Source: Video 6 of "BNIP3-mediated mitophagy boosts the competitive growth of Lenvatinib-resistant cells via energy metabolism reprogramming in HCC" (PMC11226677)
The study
The authors grow human hepatocellular carcinoma cells that are sensitive or resistant to the drug lenvatinib, either alone or mixed 1:1, and test whether the two kinds of cell affect each other's growth and survival. Resistant cells (Huh7R) were made from Huh7 by exposure to rising lenvatinib doses; a sensitive line carrying mCherry (Huh7m) is used to tell the cells apart in mixtures.

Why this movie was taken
It is one of the single-culture controls for the mixed cultures. It shows the parental, lenvatinib-sensitive Huh7 cells cultured alone. These cells carry no mCherry, and the frames are greyscale transmitted-light images with one panel. No drug treatment is mentioned for this movie. Imaging was on a high content system with a 10X objective, starting after the cells had attached; the methods give one image every 30 min for 48 h. There is no printed clock or scale bar in the frames shown, and the file has more frames than that interval would give, so many are probably repeated or blended.

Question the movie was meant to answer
How do Huh7 cells behave over 48 h when cultured alone, in number, shape and survival?

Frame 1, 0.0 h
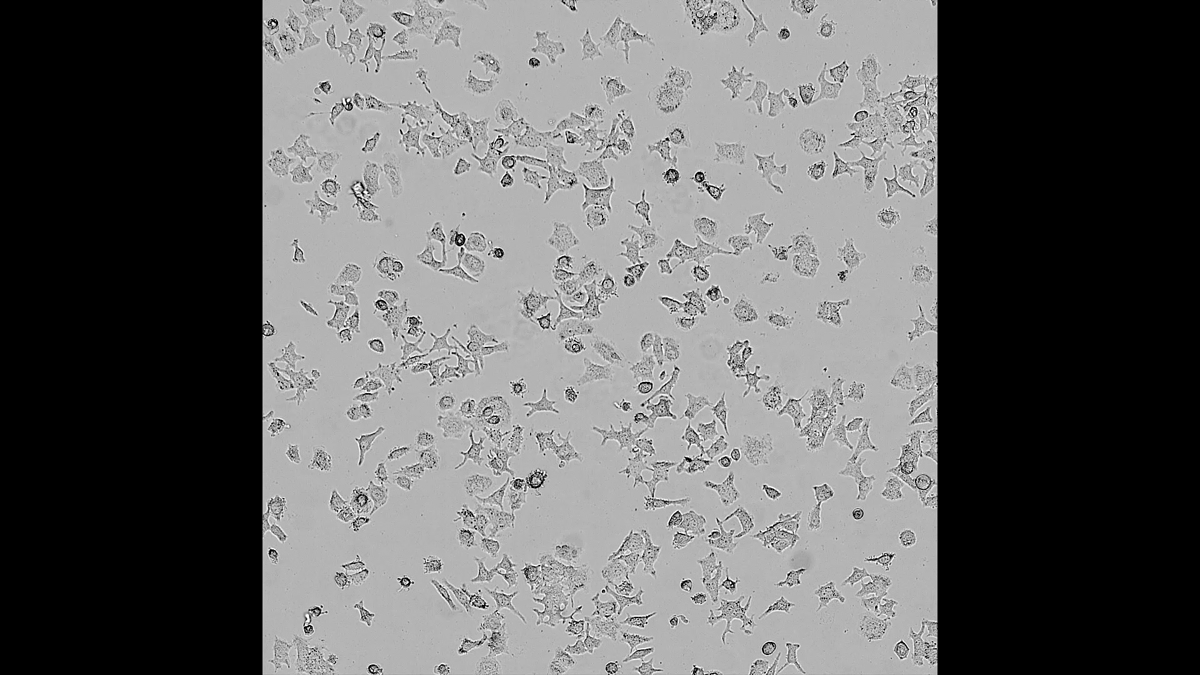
Huh7 is a human hepatocellular carcinoma line whose cells grip the substrate through integrin adhesions, spread and crawl by actin remodelling, and join neighbours through cadherin contacts into epithelial islands. In other work, FGF19-FGFR4 signalling helps drive their growth, and lenvatinib blocks FGFRs along with VEGFRs and other receptor kinases. Here the sensitive parental cells grow alone with no drug mentioned, so the movie sets the baseline for division, movement and death without resistant neighbours.

The culture is attached but sparse: cells sit singly or in small, loose clusters, with well over half of the substrate still free, so space should not yet limit division. Spreading is uneven. Some cells are flat, broad and granular, while many are angular or star-shaped with several short, tapering processes, which suggests that they are still extending protrusions and anchoring at a few points. Others are compact and round with strong refractile edges; these could be in mitosis, weakly attached or dying, and one frame cannot separate those fates. One large, flat cell carries two rounded bodies within its outline, possibly overlying or engulfed cells, or vacuoles. Clusters have gaps between their members, so cohesive epithelial sheets have not yet formed.

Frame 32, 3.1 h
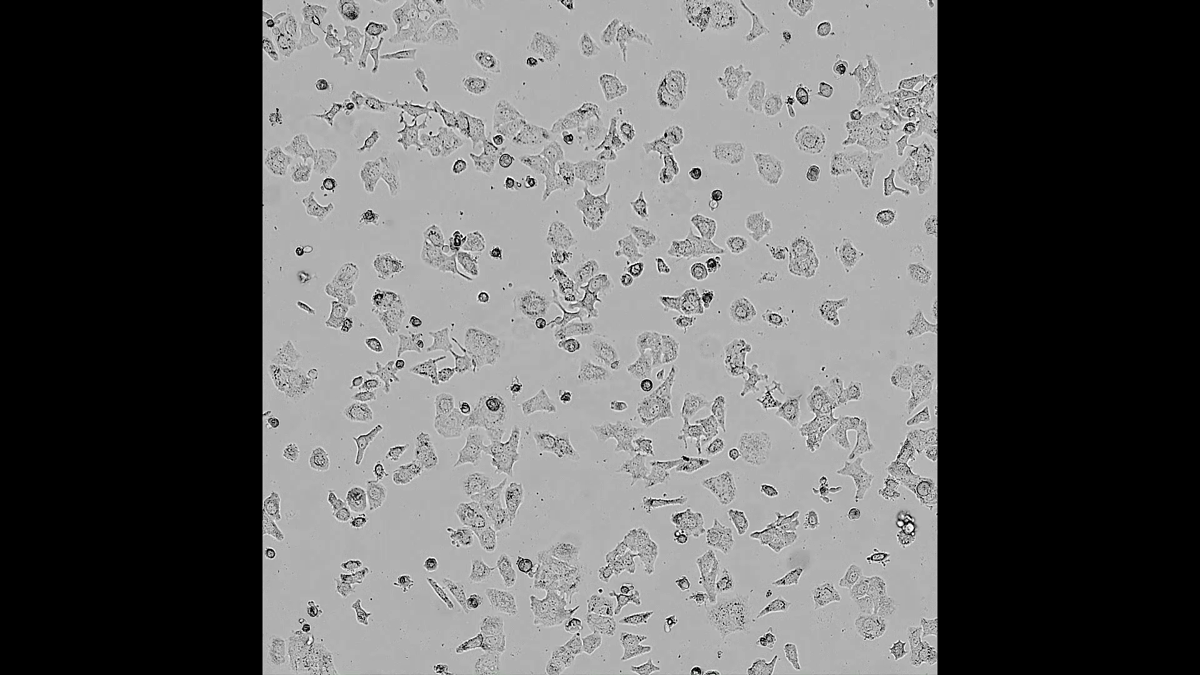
The surviving cells are mainly spreading, not multiplying. Star-shaped cells fill in the concave edges between their processes and become broad, flat polygons, with much of the change already evident by 1 h. Arp2/3-driven lamellipodia probably advance between the existing anchor points while new integrin adhesions hold them. Such quick filling also fits re-spreading after cooling or medium exchange, so the initial spikes may have been partly retraction remnants. Several neighbours now share borders in tighter patches, though cadherin junctions cannot be seen.

Some cells are lost even without drug: a rounded, spiky cell beside a central cluster breaks into bright blebs by 1 h and is gone by 1.6 h, which suggests apoptosis, perhaps after poor attachment. Near the opposite margin a knot of clear bubbles now lies against a round, spiky cell; it was not there half an hour earlier, so it could be that cell blebbing or loose debris that has settled on it. The large cell's two rounded bodies have given way to one compact, dark body, which makes simple stable vacuoles less likely but does not prove engulfment.

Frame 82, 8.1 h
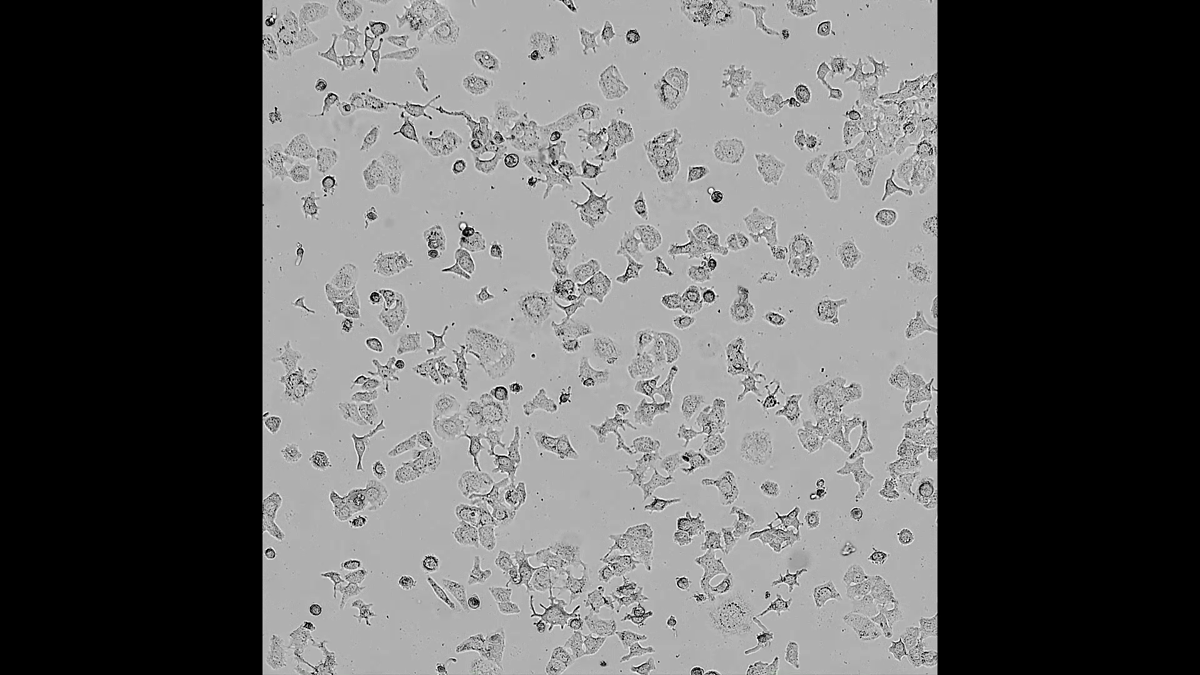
The Huh7 cells have begun to divide, while others both extend and retract their edges, so the early filling-in was not one-way maturation into flat polygons. Toward the upper right, a round cell splits into a close pair by 3.5 h that is flattening by about 6 h, and a small blocky neighbour becomes two tethered cells by 4 h. A flat polygon beside the lower cluster rounds by 5 h, is a pair by 6.5 h and two flat cells by 8 h; a flat disc toward the upper right is a ball at 6 h and a pair at 7.5 h. Rounding, equal pairing and re-spreading fit mitosis followed by integrin re-adhesion.

Several blocky cells have pulled back into stars with long, thin arms; one above the centre does so mainly after 4.8 h. Retraction between persistent adhesions, probably by actomyosin contraction, would leave such arms. Elsewhere, one large flat cell pushes out a broad lamella by 7.3–8.1 h, and a small round cell turns angular by 4.8 h and then star-shaped, showing that it was viable and attaching late.

Other round cells stay round for the full five hours, which in them argues against ordinary mitosis and suggests weak attachment, arrest or death. The bubbles near the margin are gone by 3.5 h and the cell beneath is unchanged, so they were probably debris. The dark body on the large flat cell slides to its edge by 7.5 h, so it probably lay on top rather than inside. A dark body in the small cluster carries a bright vesicle from 5.6 h, probably late-stage death.

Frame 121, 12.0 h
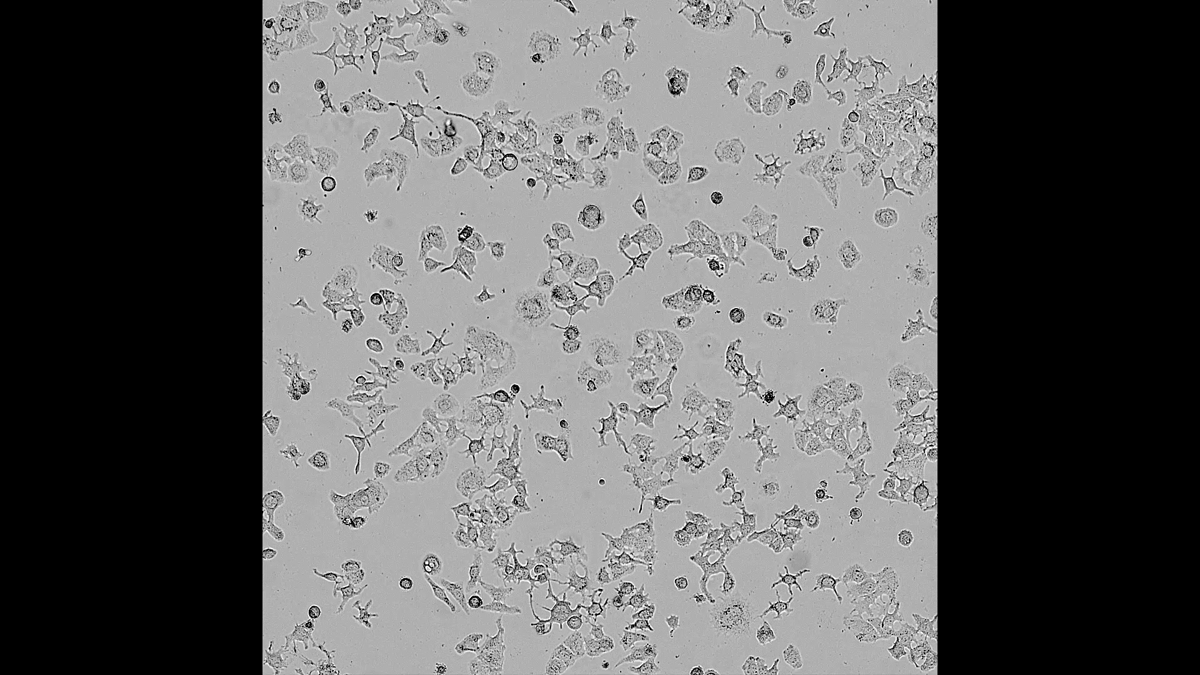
The Huh7 cells are dividing more often, and some of the new spiky cells are daughters. The broadest flat cell right of the lower centre stays spread to 8.1 h, is compact by 8.5 h, a dark ball at 9.0 h, a pair at 9.5 h and two spiky cells by 10 h; the flat cell below it follows the same course. In the cluster left of the centre, another flat cell rounds at 8.5 h and is a pair by 9.0 h. Toward the upper right, a star rounds at 10.5 h, is a pair at 11.0 h and two small stars by 11.5 h. Adhesion disassembly and cortical tension probably drive the rounding, and re-adhesion at a few points would make the daughters spiky.

Other cells remodel without dividing. A beaded thread in the upper cluster becomes a smoother, taut-looking arc, so some arms probably carry tension between anchored cells. The long-armed star cell above the centre keeps its arms to 10.7 h, then is a large, smooth sphere by 11.4 h and still is at 12.0 h. Such rapid whole-cell rounding suits mitotic entry, but detachment or early death remains possible without a division.

Death looks likelier elsewhere. One small star cell compacts by 9.4 h and vanishes by 10.7 h. A flat cell near the top condenses into a dark mass around 11.4 h, and a spiky cell near the margin becomes a clear-rimmed sphere by 9.4 h; both could instead be rounding or losing attachment.

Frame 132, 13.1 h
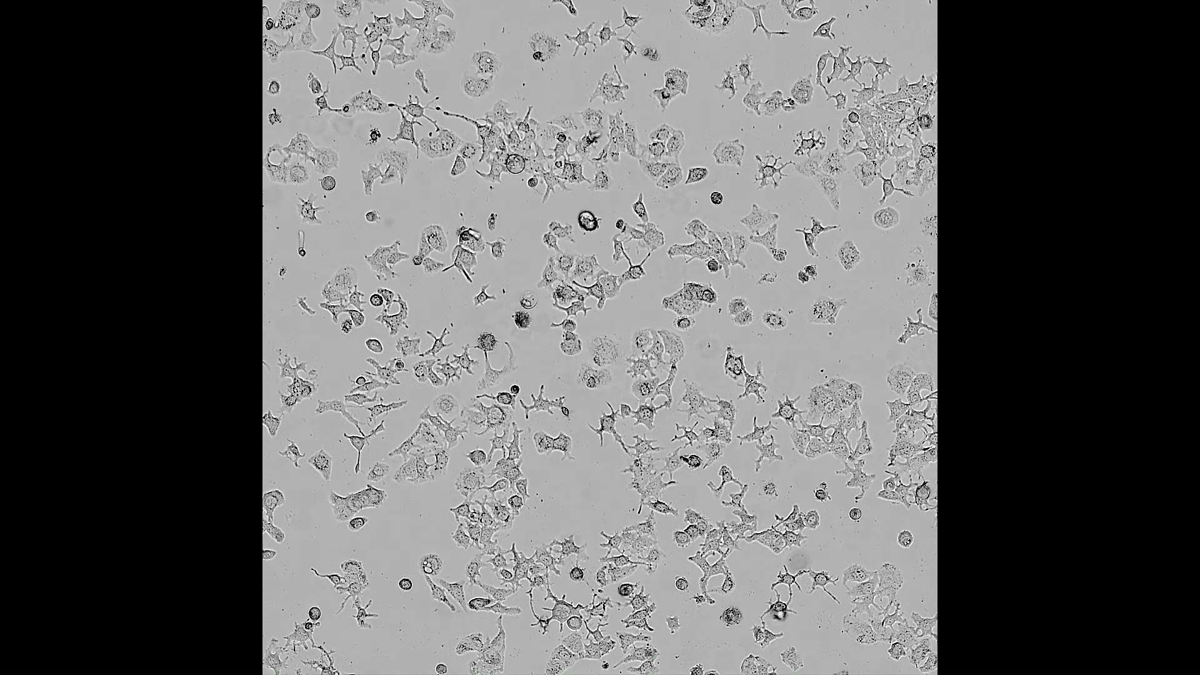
Several of the largest, flattest Huh7 cells now round up abruptly, as earlier dividing cells did, so mitotic entry is at least as likely as collapse. A granular cell left of centre, a lobed one below it and a third near the lower margin all draw in to dark, compact bodies between 12.2 and 12.6 h. The lobed cell leaves a stalk and a thin arc of trailing lamella, so its cortex probably contracted faster than its adhesions could release. None has cleaved yet, and death cannot be excluded. By 13.1 h a clear sphere lies beside the first body, either a large bleb or a drifting vesicle.

The sphere above the centre inflates a clear lobe at 12.2 h, then shrinks to a dark-rimmed bubble. Swelling without cleavage for about two hours weakens the ordinary mitosis I suggested; injury, early death or a failed mitosis would fit.

Division continues elsewhere: a dark round cell right of centre becomes two equal, paired cells by 12.2 h. Rounding is not always fatal or productive either, as a compact cell near the top flattens again without a visible pair.

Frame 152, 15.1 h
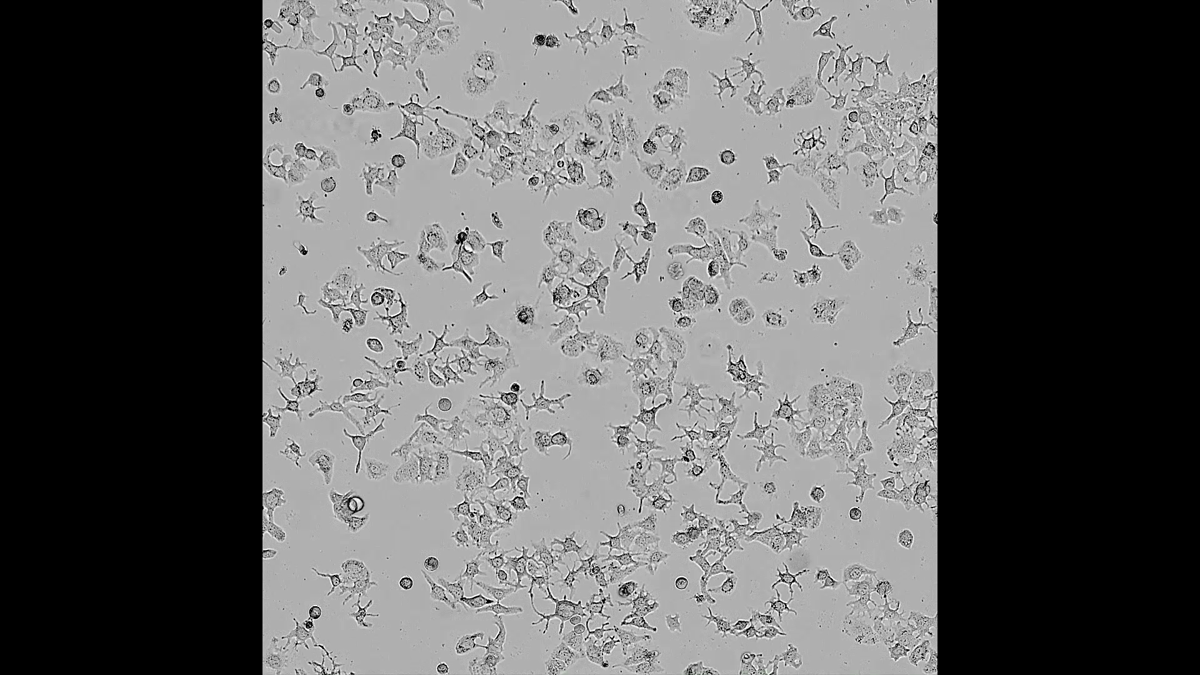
Many of the Huh7 cells are dividing, and the broad, flat cells supply much of this wave. Near the upper margin, a flat granular cell stays spread to 14.4 h, is a dark ball at 14.8 h and an equal pair at 15.1 h, with rounding and probable cleavage within about an hour. A pale round cell toward the upper right similarly becomes a pair by 14.8 h, and an older pair right of centre re-spreads into two spiky cells. The small stars are therefore probably often young daughters rather than only contracted older cells.

Two of the three large balls now look like mitoses: the lobed cell's body elongates along its stalk by 13.8 h and small star cells occupy its place by 15.1 h, while a chain of small cells replaces the lower one. The ball left of centre has not divided, but it extends a fringe of fine processes by 15.1 h, so it is probably alive and re-anchoring. The sphere above centre loses its heavy rim and looks partly flattened, weakening the death reading. A clear bubble over a cell near the lower left suggests that some damage continues.

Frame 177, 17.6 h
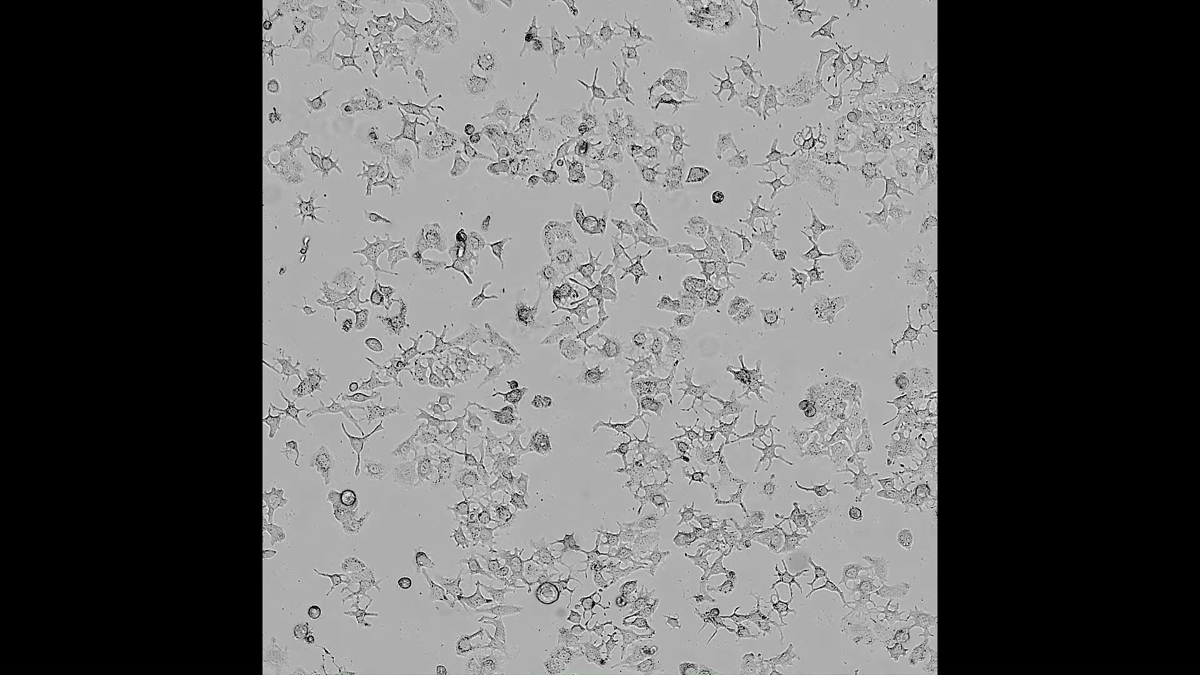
The division wave continues, and long-armed star cells now enter it as well as broad flat ones. Beside the central open area, a dark star cell keeps its arms to 15.9 h, is a ball at 16.4 h, a pair at 16.8 h and visibly flattening by 17.2 h. Another star, bordering the flat island to the right, rounds by 16.8 h and is a pair at 17.6 h. The star shape is therefore compatible with cycling. CDK1-driven adhesion disassembly and cortical stiffening probably produce the rounding, with integrin re-adhesion afterwards.

Not every rounded cell progresses. The largest long-armed star, in the lower cluster, rounds between 15.9 and 16.4 h into a sphere about twice as wide as the dividing balls, and remains undivided with a heavy, clear rim. It may be a polyploid cell delayed in mitosis, or a swelling, dying one.

Daughters and late spreaders fill some gaps, yet much substrate remains free, and the bubble at lower left persists.

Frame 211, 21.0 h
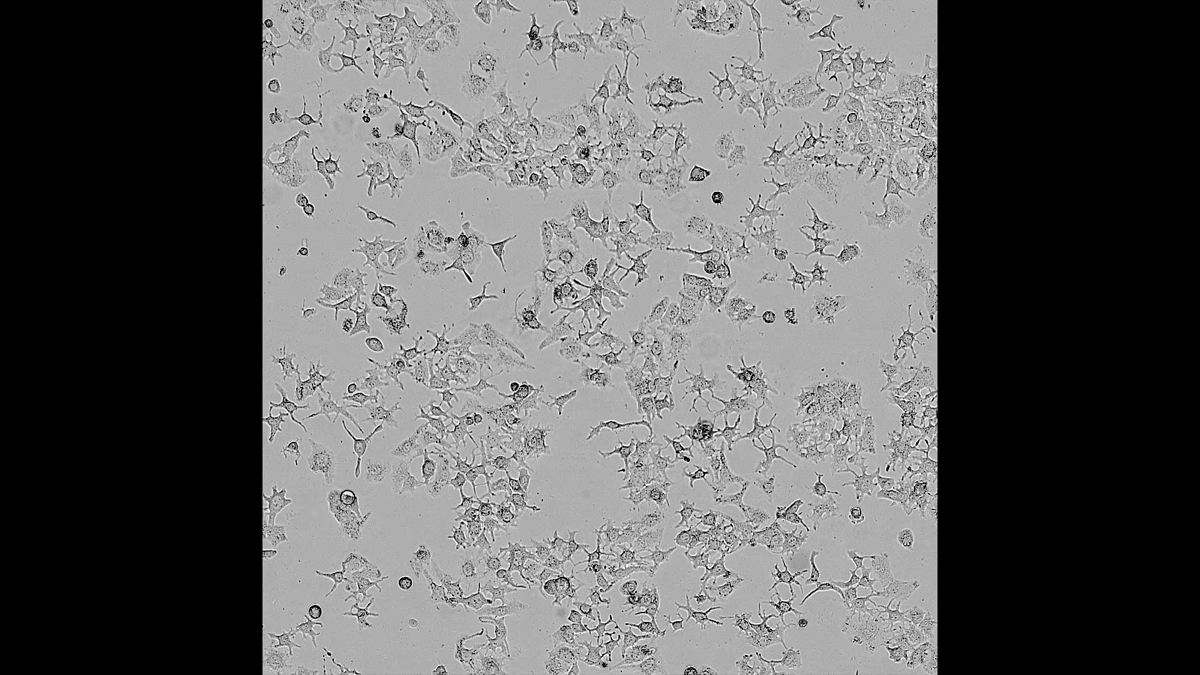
The division wave continues, and daughters re-spread fast enough to make islands denser and more continuous. A spiky, flattened cell facing the central gap stays attached to 18.7 h, is a dark ball at 19.3 h, a pair at 19.9 h and spreading again by 20.4 h. The long-armed star near the left margin rounds by 20.4 h and is a pair at 21.0 h. An earlier pair beside the gap becomes spiky by 18.2 h, and one probable daughter then crawls into free substrate, probably by Rac-driven protrusion.

The oversized sphere I left open was probably not dying: it tightens into a lobed body at 18.2–18.7 h, then settles into a granular, multi-lobed, attached mass from 19.3 h. Slow or multipolar mitosis, or slippage without complete cytokinesis, would fit; the nuclei cannot be counted.

A large, mottled dark body appears among stars right of the gap at 21.0 h, too recently to call mitosis or death. Several old spheres remain round, so recovery is not universal.

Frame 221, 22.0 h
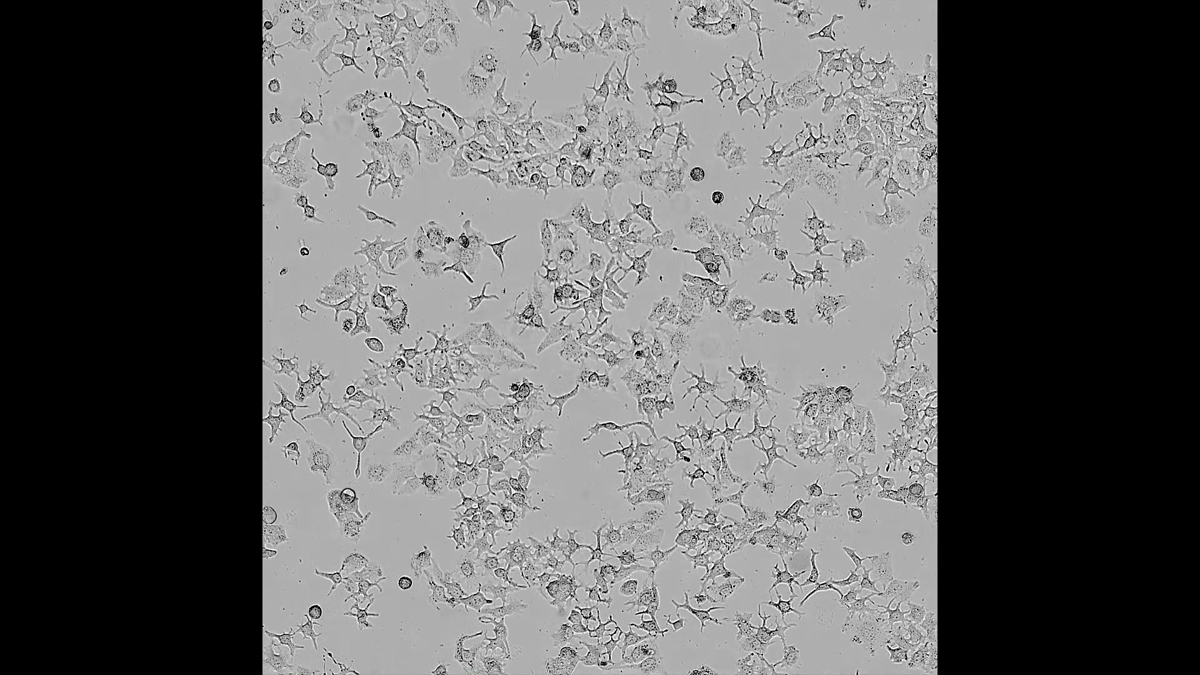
Division continues in isolated cells and islands. At the right of the centre, a lone ball becomes a close pair by 21.2 h, and both halves are flattening and turning granular by 22.0 h. Near the left margin, an older pair sends out spikes. New balls form too: an angular cell below the upper island rounds by 21.2 h, as does a long-armed star near the left margin, which keeps a tether while its body rounds. That tether may be a retraction fibre, which could guide re-spreading, but neither ball has divided.

The mottled body is gone by 21.2 h, leaving several small stars in its place. Such brief residence suggests a drifting clump or detached dead cell, although fast daughter spreading is possible. The formerly oversized sphere flattens further, favouring survival. In contrast, an oval cell within a flat area left of the central gap abruptly becomes dark and spiky at 21.7 h; collapse or abnormal mitotic exit remain possible. The free gap barely closes.

